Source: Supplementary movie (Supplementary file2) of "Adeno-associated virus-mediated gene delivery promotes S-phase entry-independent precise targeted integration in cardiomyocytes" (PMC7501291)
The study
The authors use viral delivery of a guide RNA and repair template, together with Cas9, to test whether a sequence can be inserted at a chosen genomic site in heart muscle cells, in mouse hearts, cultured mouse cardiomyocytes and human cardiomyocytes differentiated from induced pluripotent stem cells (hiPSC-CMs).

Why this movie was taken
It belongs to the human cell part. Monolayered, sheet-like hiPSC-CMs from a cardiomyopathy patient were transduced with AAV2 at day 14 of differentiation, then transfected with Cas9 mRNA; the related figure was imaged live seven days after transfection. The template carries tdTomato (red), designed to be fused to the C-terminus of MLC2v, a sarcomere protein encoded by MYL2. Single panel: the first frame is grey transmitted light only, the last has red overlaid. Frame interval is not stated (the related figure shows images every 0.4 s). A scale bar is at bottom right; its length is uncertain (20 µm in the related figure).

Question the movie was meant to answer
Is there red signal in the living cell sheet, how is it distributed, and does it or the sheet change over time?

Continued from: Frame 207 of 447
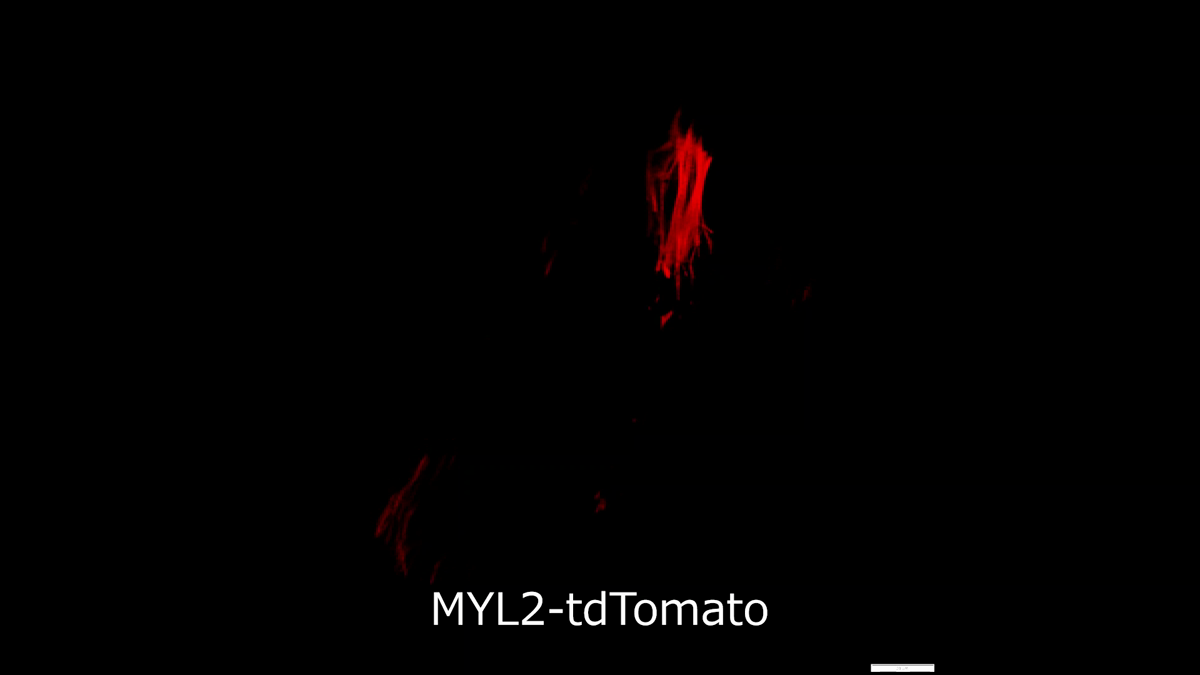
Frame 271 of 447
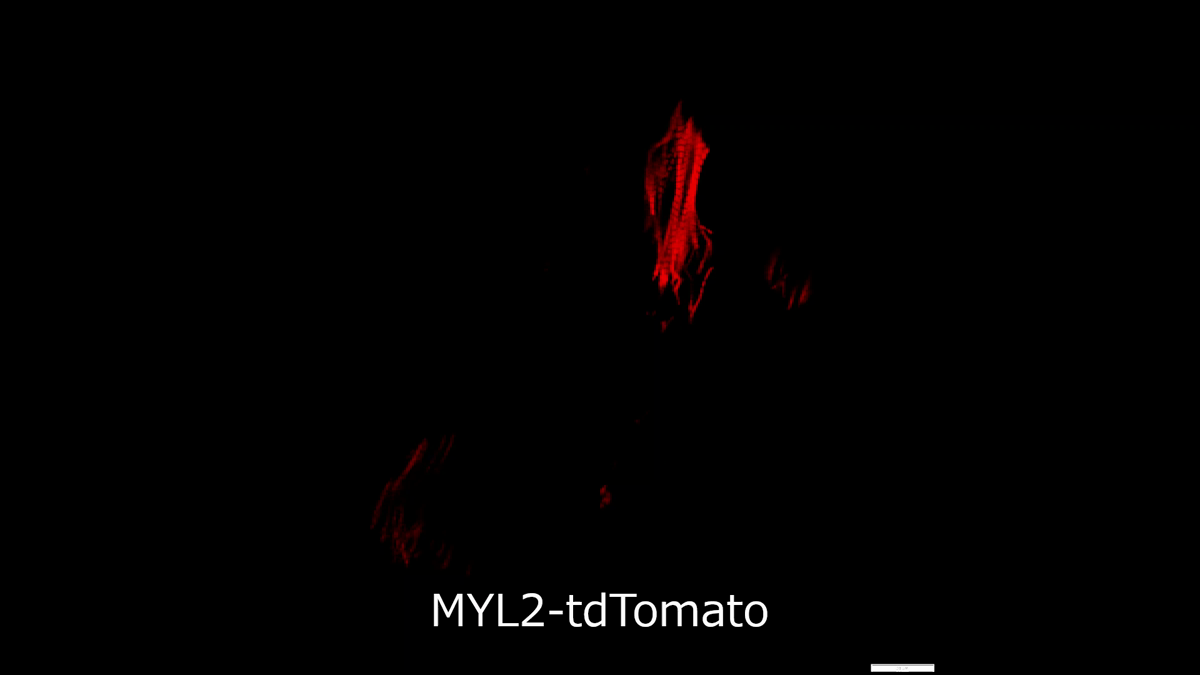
The edited cardiomyocyte first holds its contraction and then relaxes, so the cell carrying MLC2v–tdTomato completes a contraction and nearly all of its return. At first it stays short, at about 86% of resting length, while the tissue carries it about 1 µm toward the smooth corner's side. The upper end then lets go first and moves out by about 3 µm; the lower end follows later by about 3 µm the opposite way, if the bar is 20 µm. Probably calcium falls, myosin releases actin, and titin and stretched neighbours re-extend the sarcomeres. The staggered ends suggest that local pull from neighbours also shapes the return.

The cross-bands, lost during shortening, reappear as the cell lengthens and return to a spacing of about 2.1 µm. The fusion therefore stays in register on the thick filaments through the cycle, although steadier focus must also help.

The faint cell toward the smooth corner swings back about 3–5 µm and re-extends, the group farther out reappears, and the filaments beside the bright cell vanish. This reversal supports movement through focus over changing expression. Neighbours could still be driving part of the motion, and rhythm needs another cycle.

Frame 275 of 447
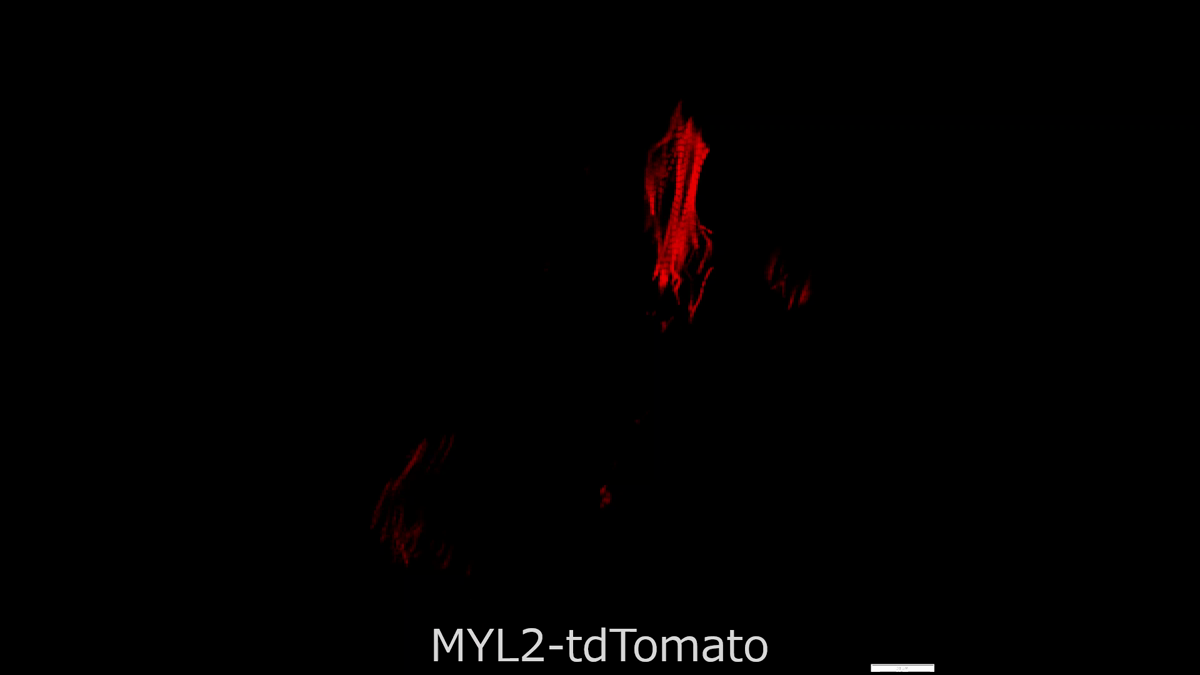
The edited cardiomyocyte shows no further change: both of its ends, its cross-bands and the fainter labelled filaments elsewhere in the sheet all hold their positions and brightness. This fits a relaxed cell at its re-extended length, with MLC2v–tdTomato still in register along the thick filaments. The images are still live, so the rest is real, but this short piece of it cannot give the beat interval.

The labelled cells remain few and separated by dark sheet, as before. A second shortening of the bright cell is still needed to show rhythm.

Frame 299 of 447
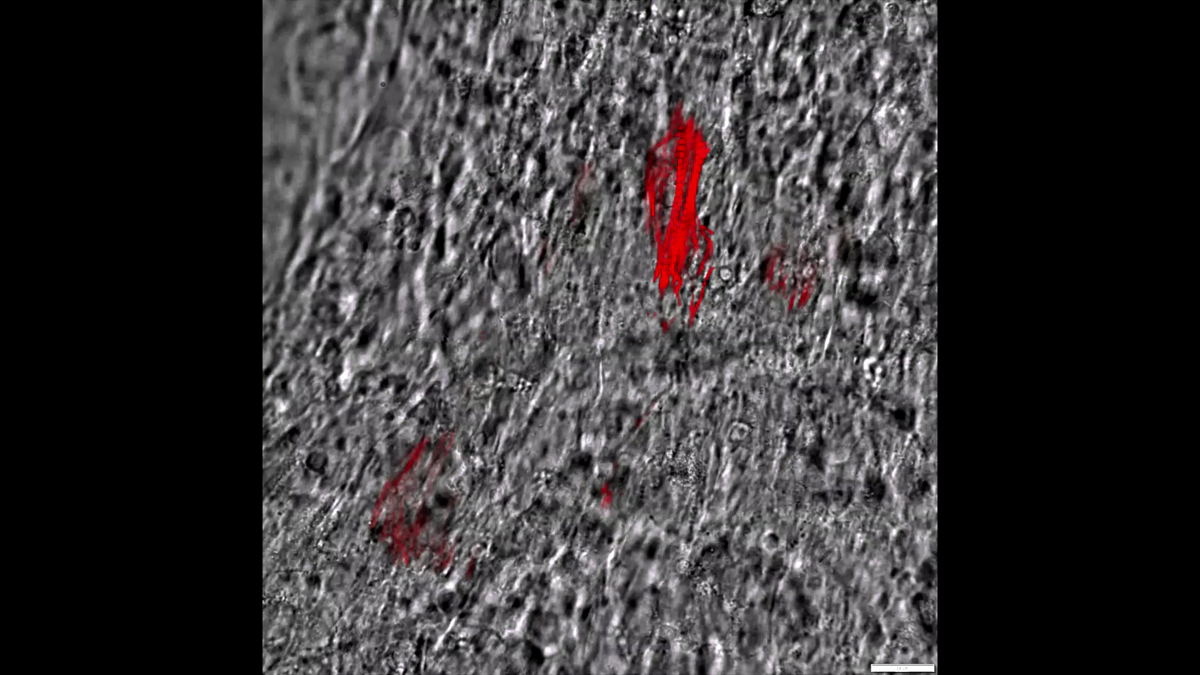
The edited cardiomyocytes can now be placed within the living sheet: they are part of a continuous tissue, and the dark areas around them are filled with cells that show no detectable MLC2v–tdTomato. The bright cell's myofibrils run roughly along the ridges of its neighbours, with no obvious gap or damage around it. That would suit mechanical coupling, although junctions are not visible here.

The bright cell does not contract: both ends stay put while the view changes from fluorescence alone to the overlay. Its cross-bands look more filled in, but without shortening this is best explained by stronger display saturating the gaps between thick filaments.

Thin filaments also show between the bright cell and the smooth corner, and past the group farther out. Some sat where barely visible specks already were, so this is probably weak signal made visible, not new expression. Earlier counts of labelled cells may therefore be slightly low, yet most of the sheet still lacks signal, consistent with infrequent editing.

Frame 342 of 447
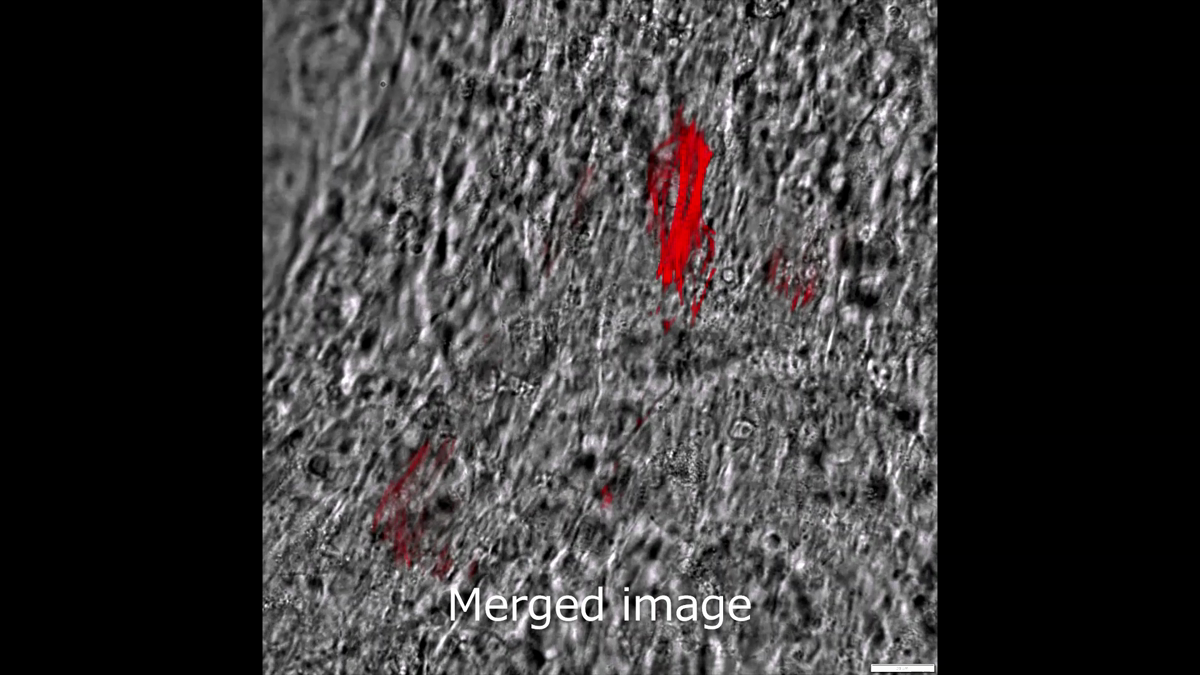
The edited cardiomyocyte and its unlabelled neighbours begin to deform together, the start of a contraction in the coupled sheet. After a long quiet stretch, the change builds over the last few images. The bright cell's upper end moves inward by about 1–1.5 µm, if the bar is 20 µm, while the lower tips of its main bundle draw about 1 µm the other way, a shortening of about 4%. Cross-bands in its upper part become less distinct again, as expected if MLC2v–tdTomato-bearing thick filaments overlap more with actin, though motion or defocus could also blur them.

Texture changes across the dark sheet in the same images, so cells without detectable fusion move too. The faint cell on the smooth-corner side shifts by about 1 µm and loses some filaments, probably through focus. Shared timing fits electrical or mechanical coupling but cannot show whether the edited cell pulls or is pulled. The labelled filaments and the sheet match the earlier single views at the same point after the quiet stretch, so this is almost certainly the same beat shown again and not a second one.

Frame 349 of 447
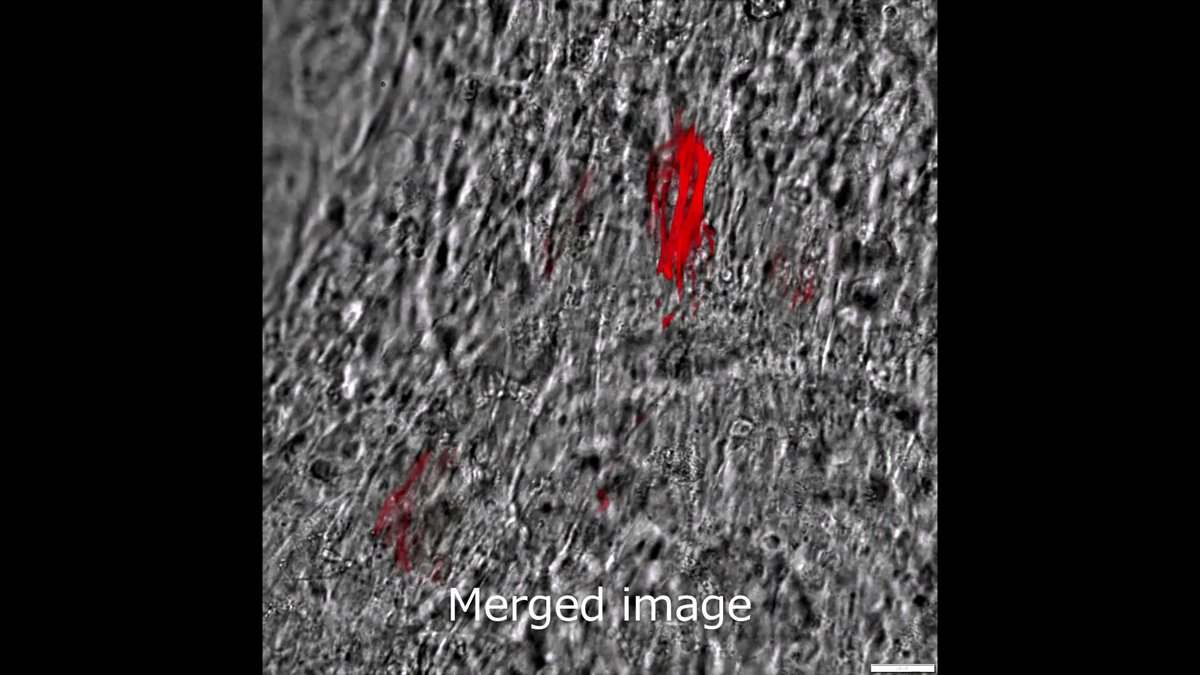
The edited cardiomyocyte keeps shortening with its neighbours, so contraction is still building in the coupled sheet. Its upper tip and the lower ends of its main bundle move toward each other by about 1.5 µm each, if the bar is 20 µm, bringing the cell to about 90% of resting length. Drift cannot make ends converge; active sliding of the MLC2v–tdTomato-bearing thick filaments probably does, though compression by neighbours could contribute.

The thin filaments along the bright cell's lower flank and the group farther out fade, while those between the bright cell and the smooth corner strengthen. Such opposite changes argue against bleaching or a display change, and fit cells tilting or thickening through focus. The faint cell's upper filaments draw along the sheet by about 2 µm while its lower tip moves somewhat less, so it probably shortens a little as well as being carried, although defocus could trim its tips.

The unlabelled cells shift in every one of the same images, by smaller and smaller amounts, as the fast phase of shortening ends. No relaxation is visible yet.

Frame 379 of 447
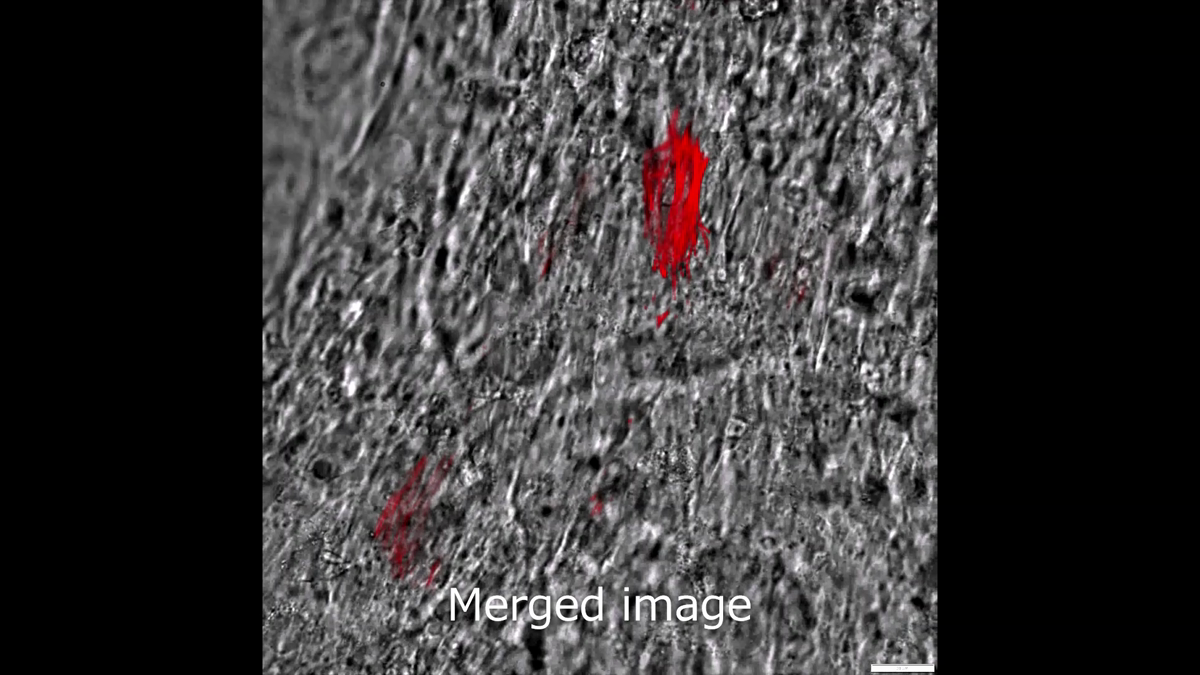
The edited cardiomyocyte reaches peak shortening and holds it. Its two ends close in by a further 1–1.5 µm in total, then its length stays nearly constant at about 88% of rest while the whole cell is carried about 1–1.5 µm toward the smooth corner's side (if the bar is 20 µm). MLC2v–tdTomato-bearing filaments are probably holding force while neighbours pull the cell sideways.

Unlabelled cells farther out, marked by the ringed vesicle and granular cell, move about 1–2 µm the same way; landmarks nearer the corner barely move, so this is not drift alone. This matches the transmitted-light sequence, supporting a replay of the same contraction over a second beat.

The faint cell is carried about 1–2 µm further along the sheet, and its upper end moves slightly more than its lower tip. It therefore stays somewhat short as well as being pulled, so it is not purely a passenger. The group farther out dims and other filaments strengthen, probably through focus. The bright cell has not begun to lengthen.

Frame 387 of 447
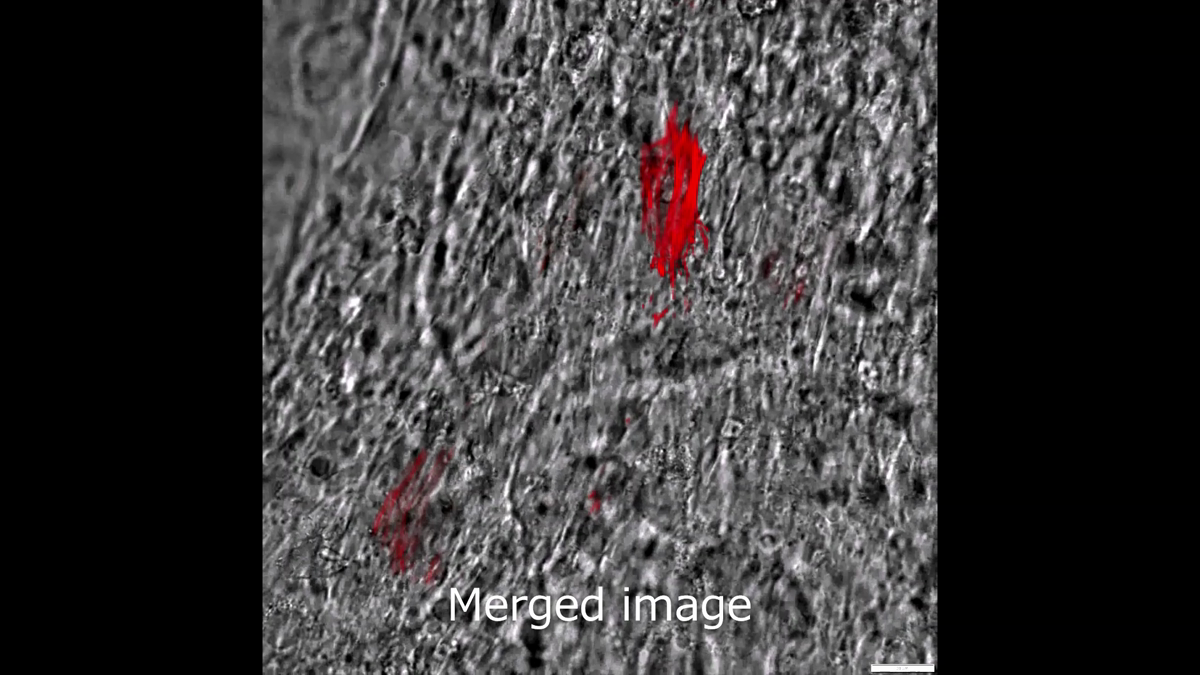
The edited cardiomyocyte is starting to relax while tension elsewhere in the sheet has not yet let go. Its upper end moves out by about 1–1.5 µm (if the bar is 20 µm), while its lower end follows the same way by about 0.5 µm. The cell therefore lengthens by nearly 1 µm, as expected if calcium is falling and MLC2v–tdTomato-bearing myosin is releasing actin, though pull from neighbours could also stretch it. Its cross-bands are not yet clear again.

The faint cell swings back along the sheet by about 1–2 µm, its upper end slightly faster than its lower tip, as if it too is beginning to re-extend. Filaments between the bright cell and the smooth corner dim, probably leaving focus as cell height changes.

Unlabelled cells near the corner recover about 1 µm, but the far-side ringed vesicle still moves toward the corner by a similar amount. This staggered release repeats the transmitted-light order, again favouring a replay over a new beat.

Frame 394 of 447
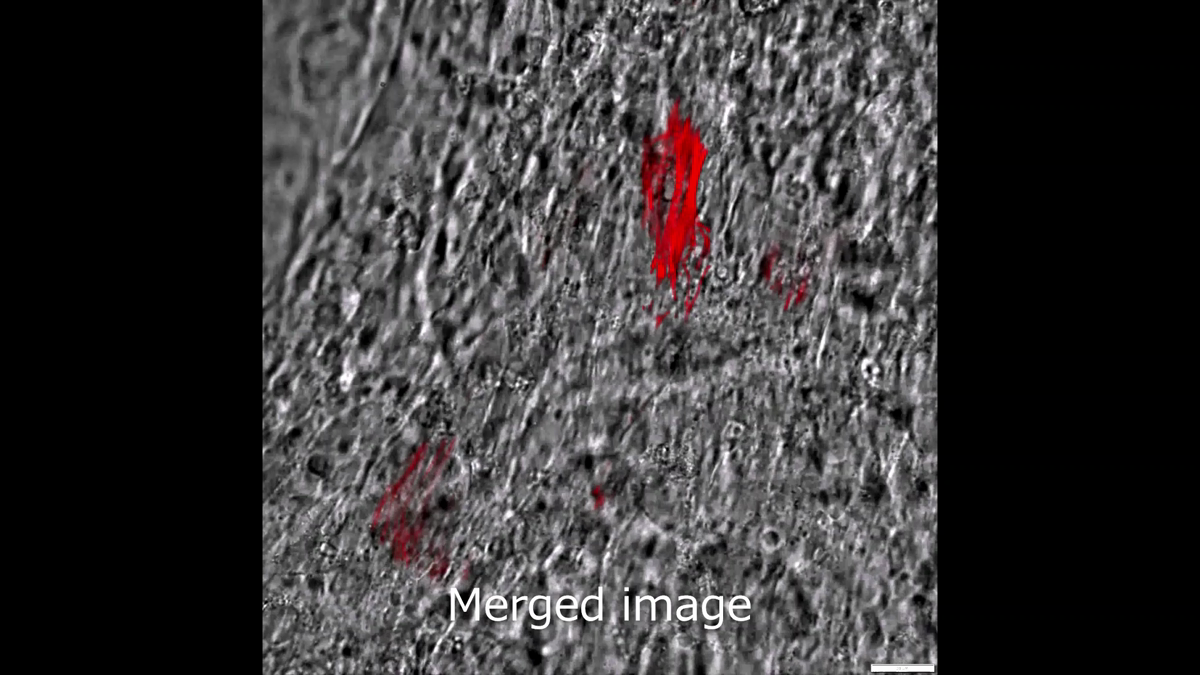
The whole sheet is now letting go, and the edited cardiomyocyte lengthens quickly from both ends. Its upper tip moves out by about 2 µm and the lower ends of its main bundle by about 1 µm the opposite way (if the bar is 20 µm), so neither drift nor simple carrying explains it. The upper end is almost back at its resting place, while the lower end still has most of its return to make. Probably myosin bearing MLC2v–tdTomato is detaching from actin while titin and stretched neighbours pull the sarcomeres longer. Cross-bands remain hard to see, partly because the overlay display is brighter.

Thin filaments return along its lower flank and the group farther out strengthens, while those toward the smooth corner nearly vanish. This reverses the contraction pattern, as expected if cells settle back through focus rather than gain or lose fusion protein.

The faint cell swings about 2 µm back along the sheet. Far-side tissue begins to move back from the corner, by up to about 0.6 µm, while near-corner granules recover about 1–1.5 µm along the tissue. This matches the transmitted-light release, so it is most likely the same beat replayed.

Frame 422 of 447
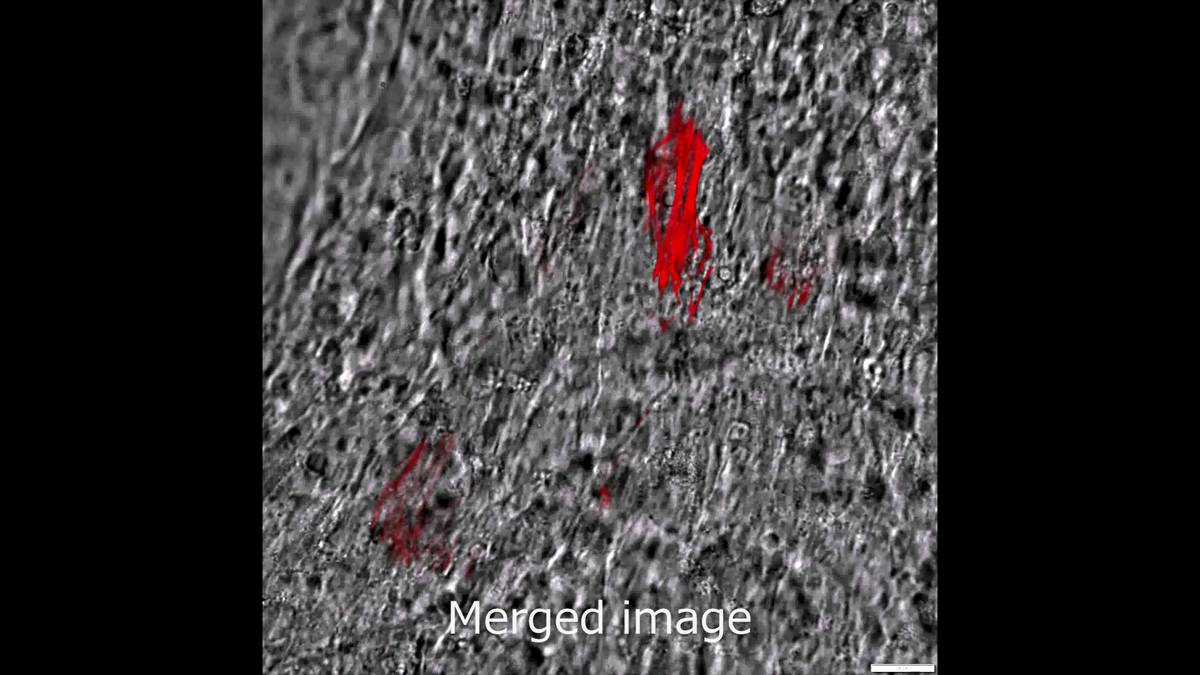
The sheet finishes relaxing, and the edited cardiomyocyte completes its re-extension mainly from its lower end. The lower ends of the main bundle move out by about 2–2.5 µm (if the bar is 20 µm), while the upper end shifts less than 1 µm, so the cell gains about 2 µm and returns to within about 1% of its resting length. At the same time the whole cell is carried about 0.5–1 µm away from the smooth corner's side as the middle of the tissue recoils. The two ends therefore relax one after the other, perhaps because the neighbours attached to them release at different times. Cross-banding returns in its upper filaments, as expected if MLC2v–tdTomato bands are separating again, though steadier focus would also help.

A small labelled patch between the bright and faint cells moves about 2 µm the same way, and the nearby ringed vesicle about 1.5 µm. The faint cell shifts only about 1 µm or less, along the sheet, so drift alone cannot explain it.

Movement is fastest at first, then dies away, consistent with falling tension. The same recoil and fine line between central cells appeared in transmitted light, so this still looks like one beat replayed; rhythm remains unproven.

